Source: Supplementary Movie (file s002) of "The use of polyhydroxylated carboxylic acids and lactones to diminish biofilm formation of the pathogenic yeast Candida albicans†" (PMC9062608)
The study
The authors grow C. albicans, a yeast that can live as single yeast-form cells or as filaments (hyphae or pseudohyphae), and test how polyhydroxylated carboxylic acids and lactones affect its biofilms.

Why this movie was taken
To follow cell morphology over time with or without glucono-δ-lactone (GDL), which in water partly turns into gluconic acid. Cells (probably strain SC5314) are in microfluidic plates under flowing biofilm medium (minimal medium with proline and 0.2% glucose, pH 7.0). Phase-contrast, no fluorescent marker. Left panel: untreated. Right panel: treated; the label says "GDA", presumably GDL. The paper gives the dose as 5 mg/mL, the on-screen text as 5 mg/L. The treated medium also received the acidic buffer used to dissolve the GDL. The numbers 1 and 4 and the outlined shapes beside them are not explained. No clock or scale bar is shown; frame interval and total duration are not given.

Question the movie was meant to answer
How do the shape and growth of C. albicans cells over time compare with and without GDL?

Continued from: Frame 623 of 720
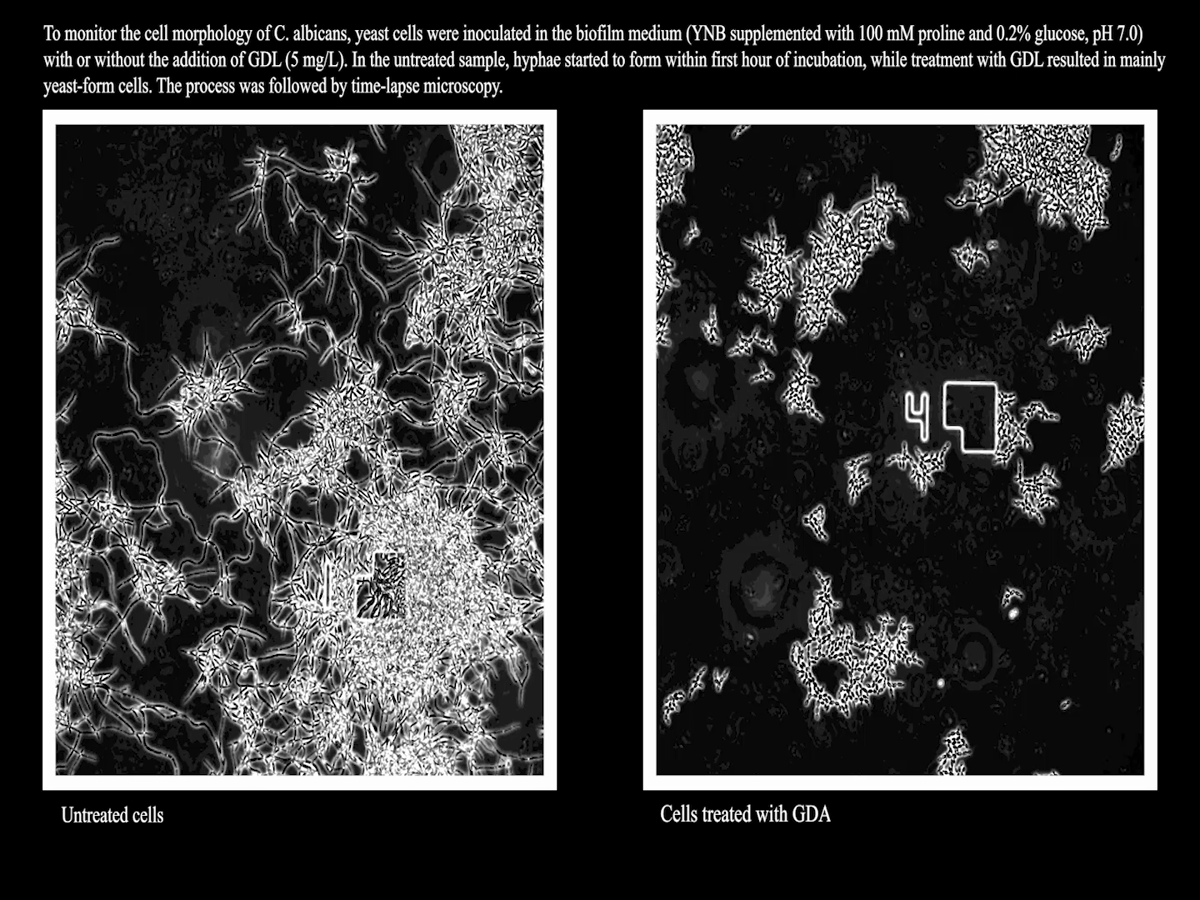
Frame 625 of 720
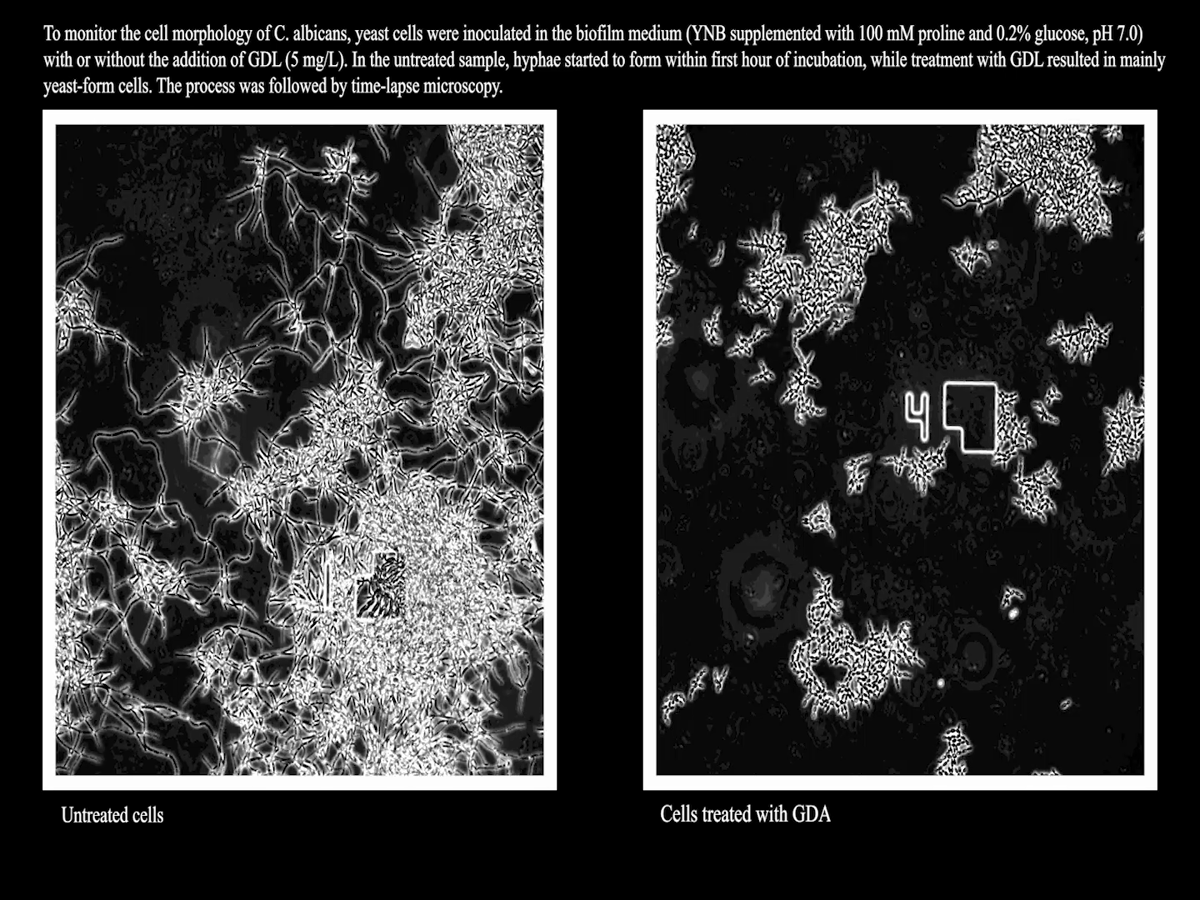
The treated yeast go on growing as cohesive but fragile colonies. The two large neighbours above the marker now touch and begin to fuse: budding cells have bridged the narrow gap in its lower part, leaving a notch above, and a short chain reaches from the joined mass almost to the colony below. The ring's central gap shrinks by about a third. The chain that had recently joined the colony beside the marker is already detached and lies as two small pieces, so that link was weak, and contact through displacement now looks as likely as bridging by new cells. Another small group loses part of itself and small groups shift or appear nearby, consistent with flow breaking and redistributing daughters that stay only loosely attached.

The untreated hyphae keep their existing paths, with further thickening of the dense mat and a short advance of some peripheral tips.

This is one step between consecutive acquired images, like every earlier step in the movie, and it raises treated coverage by about 11% and untreated coverage by about 5%.

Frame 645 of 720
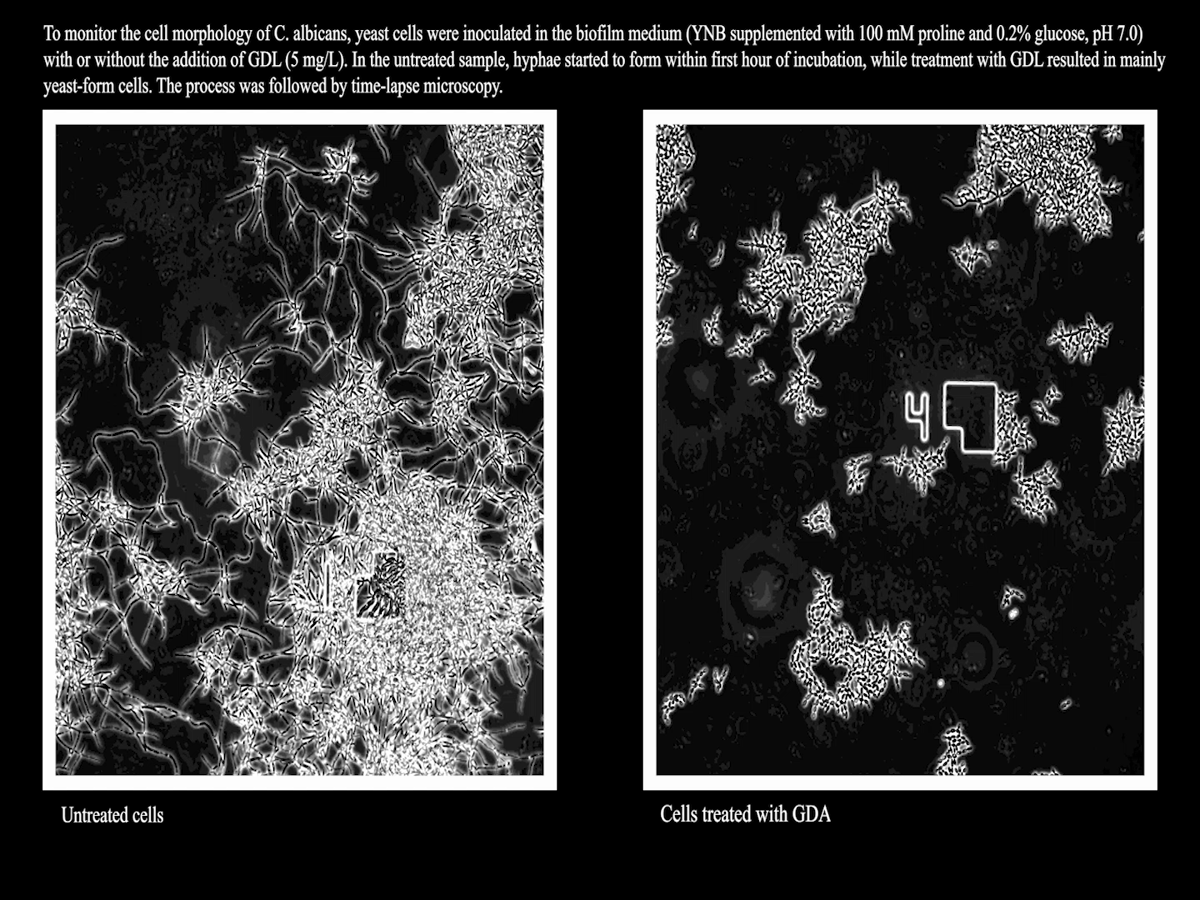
Neither population changes over this interval because both moments show the same acquired image, held as every image in this movie is. The stillness therefore says nothing about nutrient exhaustion, quiescence, firm attachment or a late GDL effect.

The held image does preserve the contrast: untreated cells form a mat of interwoven filaments, while treated cells form compact patches of short cells separated by bare surface. Their growth has therefore been redirected more than abolished, although lower pH and sparser seeding still cannot be separated from GDL itself.

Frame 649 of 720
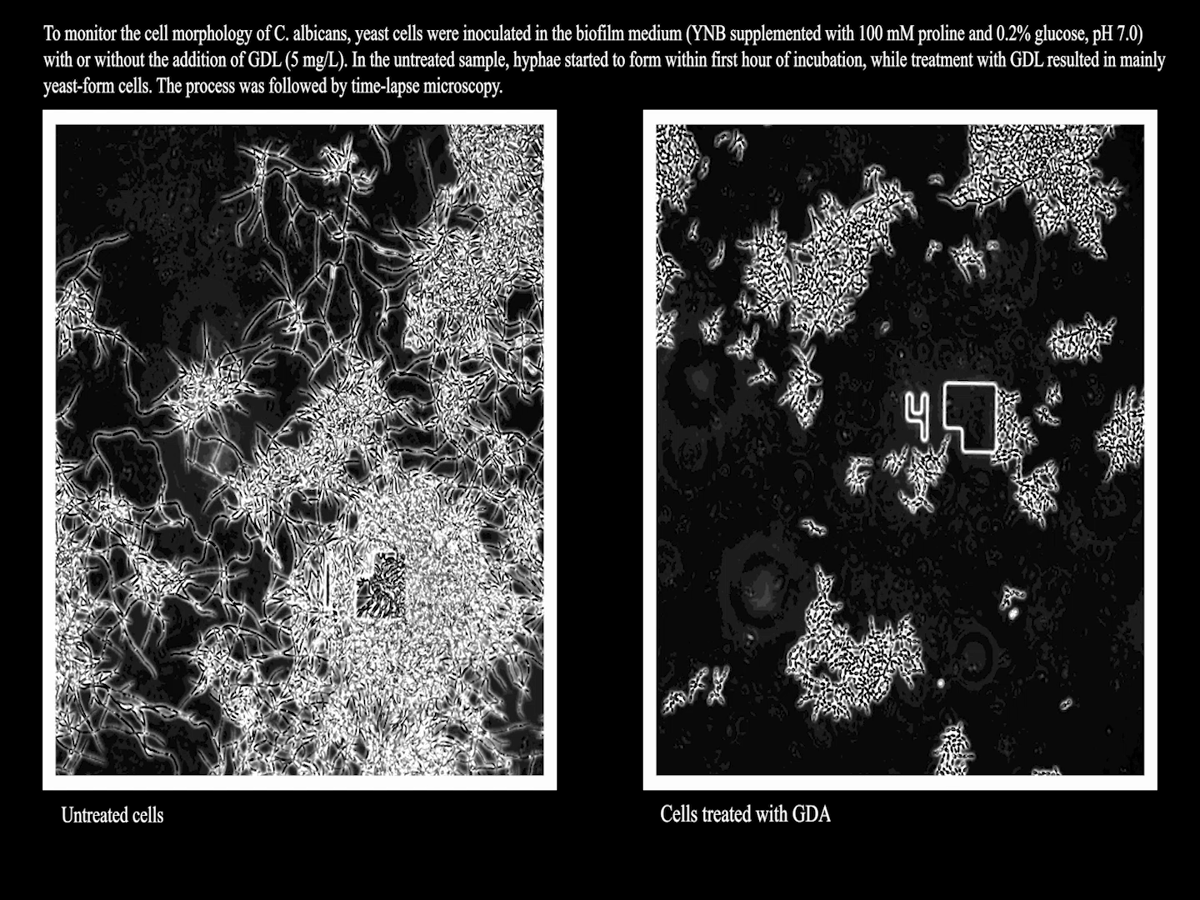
The treated yeast keep adding buds and shedding pieces at once in the next acquired image, their covered area rising by about 13% in this single step. New cells thicken the merged mass above the marker and the large colony at the upper edge, nearly fill the ring's central gap, and bring the two colonies to the right of and below the marker into apparent contact.

Cohesion stays weak. The chain running down from the merged mass no longer bridges toward the colony below, and the small triangular cluster is gone, leaving only a short group near its former place. A multi-armed group now hangs from the colony under the marker, too large for a few new buds, so it was probably carried there, while that colony's side arm has separated. Other small groups appear on bare surface near the upper colonies, consistent with flow redistributing loosely attached daughters.

The untreated hyphae keep their paths, thicken the mat and still advance at the free edge, with no comparable shedding visible, probably because interwoven filaments anchor one another. In other flow chambers, mutants that make more hyphae also detach less (PMC6707306).

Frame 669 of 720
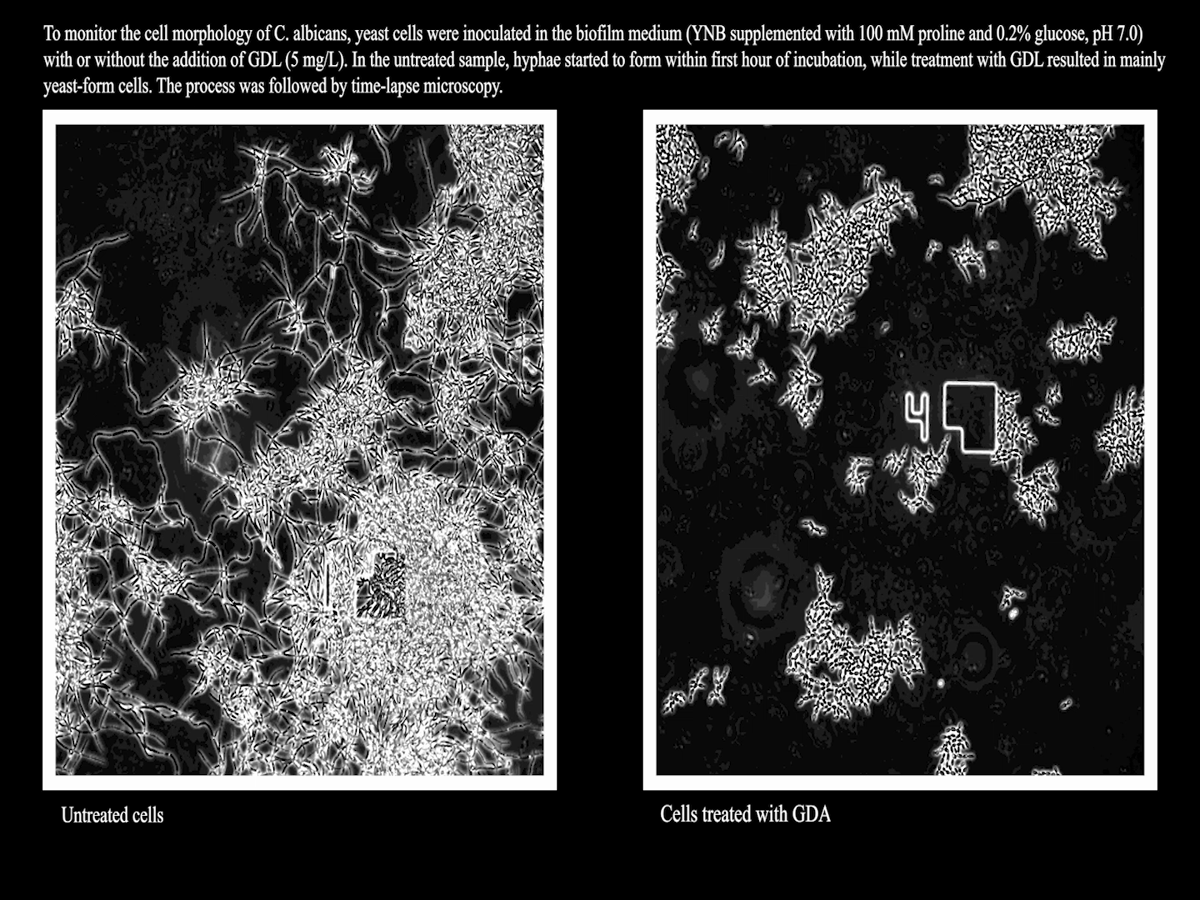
Neither population changes over this interval: untreated tips, mat gaps, treated colonies and even the loosest treated pieces all stay exactly in place, because the same acquired image is still on screen. It tells us nothing about whether either culture is slowing, running short of nutrients or becoming quiescent.

It also means that the fragments, such as the short group near the former triangular cluster and the multi-armed group under the marker, cannot be called firmly reattached, because their stillness was not tested against real flow.

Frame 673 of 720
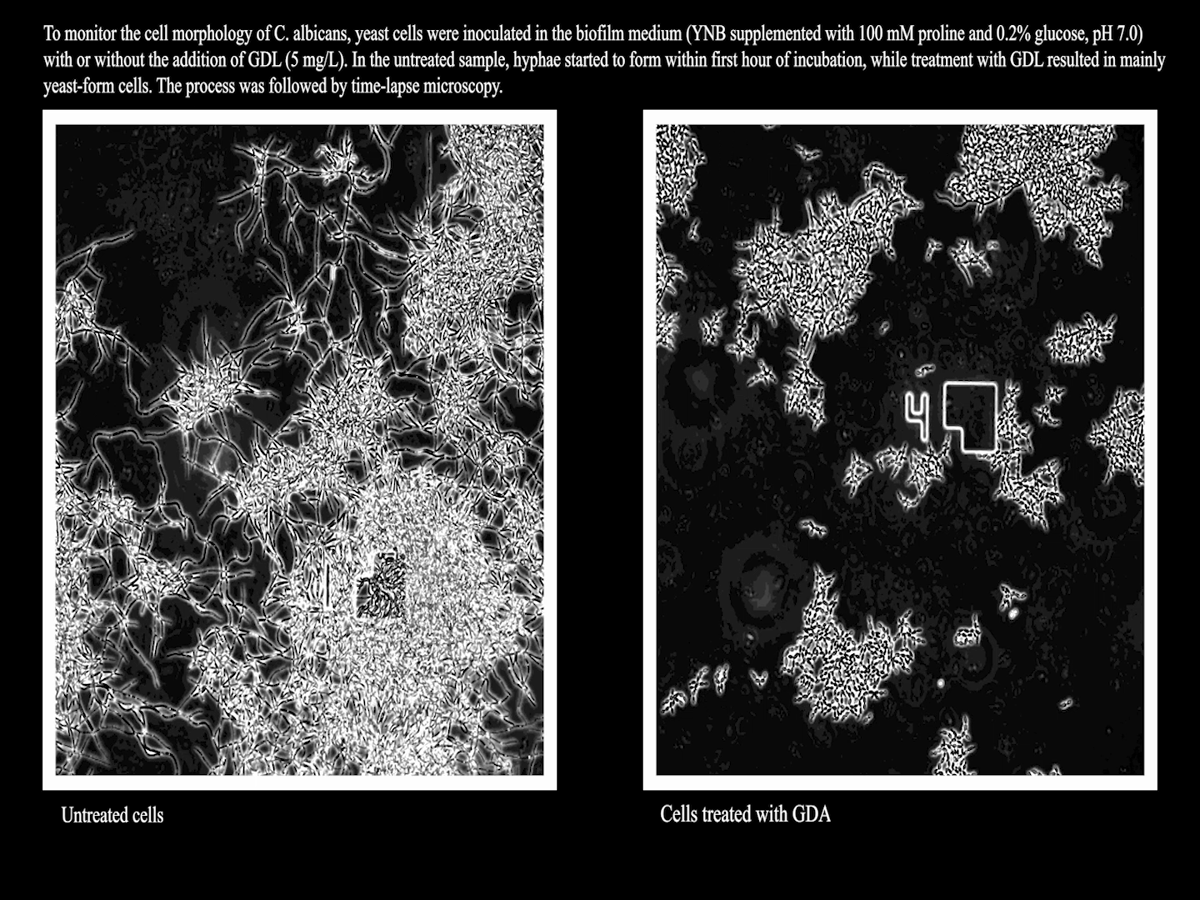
The treated yeast keep budding in the next acquired image, and most new cells fill space within or between colonies. The mass above the marker closes most of the narrow cleft between its two lobes, so they now form one body. Its lower chain is bridged again, the ring's central gap has filled except for pinholes, and the link between the colonies right of and below the marker has widened. The long filament along the upper colony's edge gains no visible length while its neighbours multiply, so the treated cells' growth is going into buds rather than sustained apical extension.

Flow probably continues redistributing daughters: two small groups near the upper left colonies vanish, while others appear above the "4", near the top edge and beside the former ring.

The untreated mat thickens slightly along established hyphae, and a few peripheral filaments extend, so tip growth has not ended there.

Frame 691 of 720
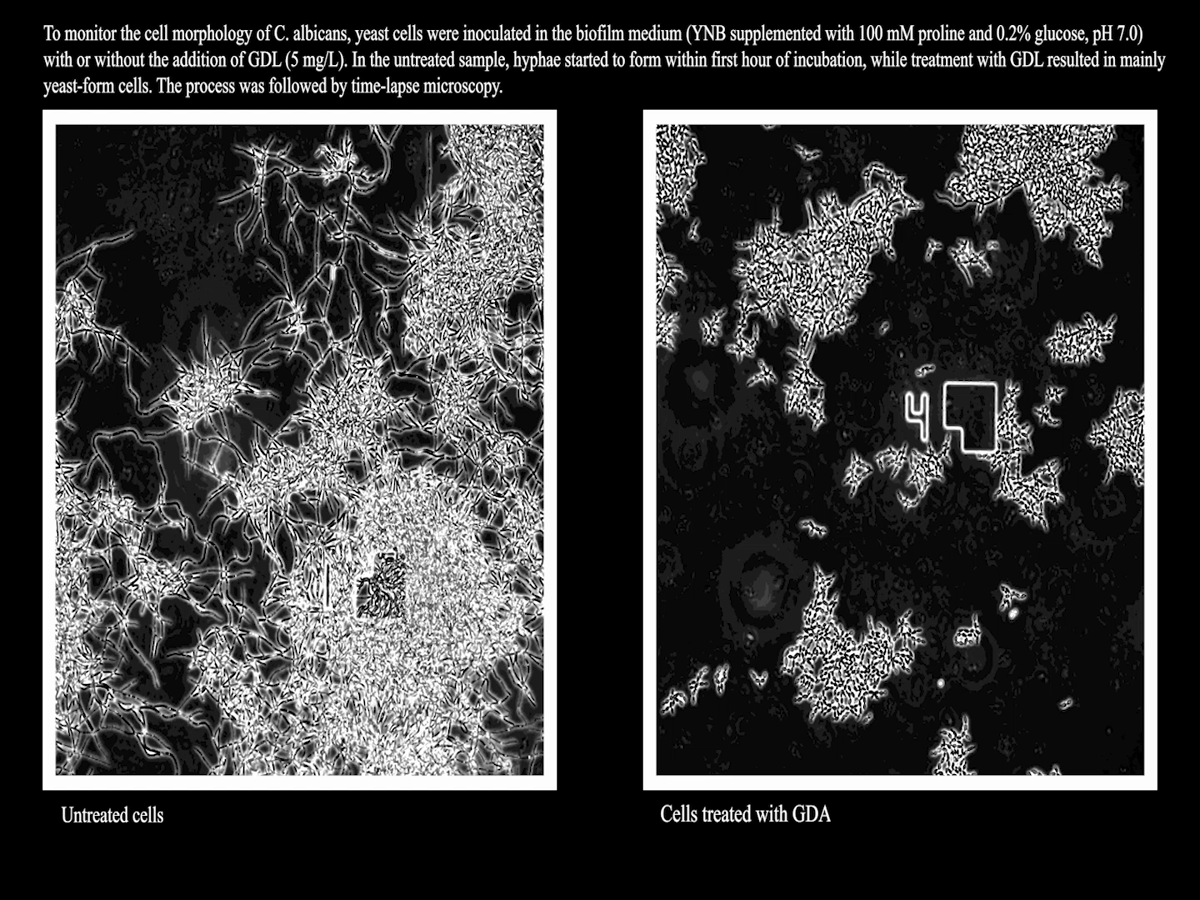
Neither population changes over this interval, because the same acquired image is still on screen. The treated groups that had just appeared above the "4", near the top edge and beside the former ring stay exactly in place for the same reason. This gives no evidence that either culture has stopped growing or that the newly arrived daughters have attached firmly.

What persists is the difference in form: untreated cells remain a mat of interwoven hyphae, while treated cells remain compact patches of short, oval to rod-like cells with bare surface between them. That fits GDL treatment favouring budding over sustained tip extension, though the acidic buffer could still contribute.

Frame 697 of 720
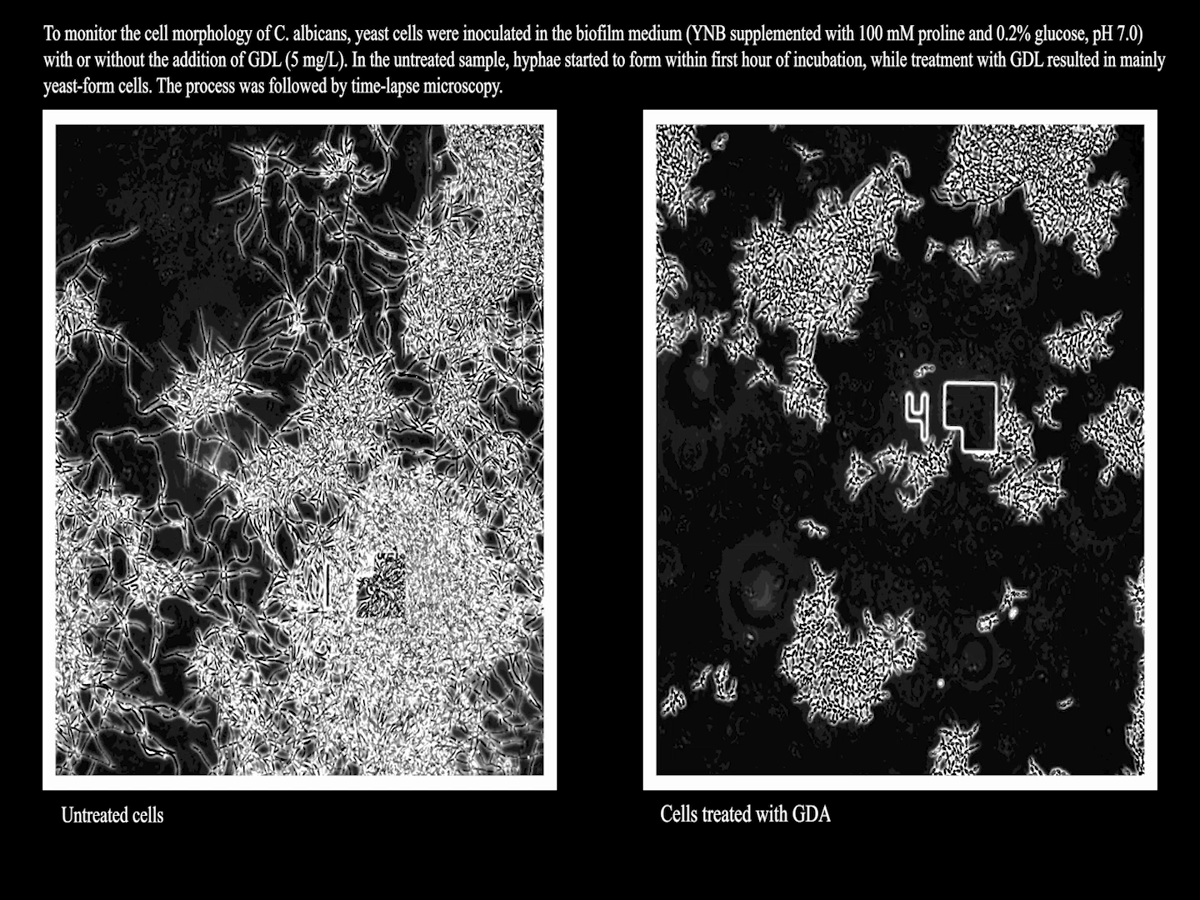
The treated yeast keep budding in the last acquired image, mostly into spaces within their colonies. The former ring, now a solid mass below the marker, broadens and packs the bay between its arms. The colony against the marker fills its notches with short cells, and small groups left of the mass above the marker grow together. None sends out a sustained hypha, so division still adds biomass mainly as packed buds. Treated coverage rises by about 14%, helped by arrivals, against about 5% in the crowded untreated field, so treated growth is not slackening.

Attachment remains uneven. The block-like group right of the former ring and the V-shaped group to its left are gone. A smaller piece now lies beside the group at an inert round cell, perhaps a displaced remnant of the block. The looped arm on the mass above the marker opens into a hook, so some cells probably shifted or broke away. A large patch at the lower right edge is too big for local budding, so it was probably carried or pushed in from outside the view.

The untreated hyphae keep their paths while the mat thickens slightly and a few peripheral tips advance, again suggesting firmer mechanical anchorage.

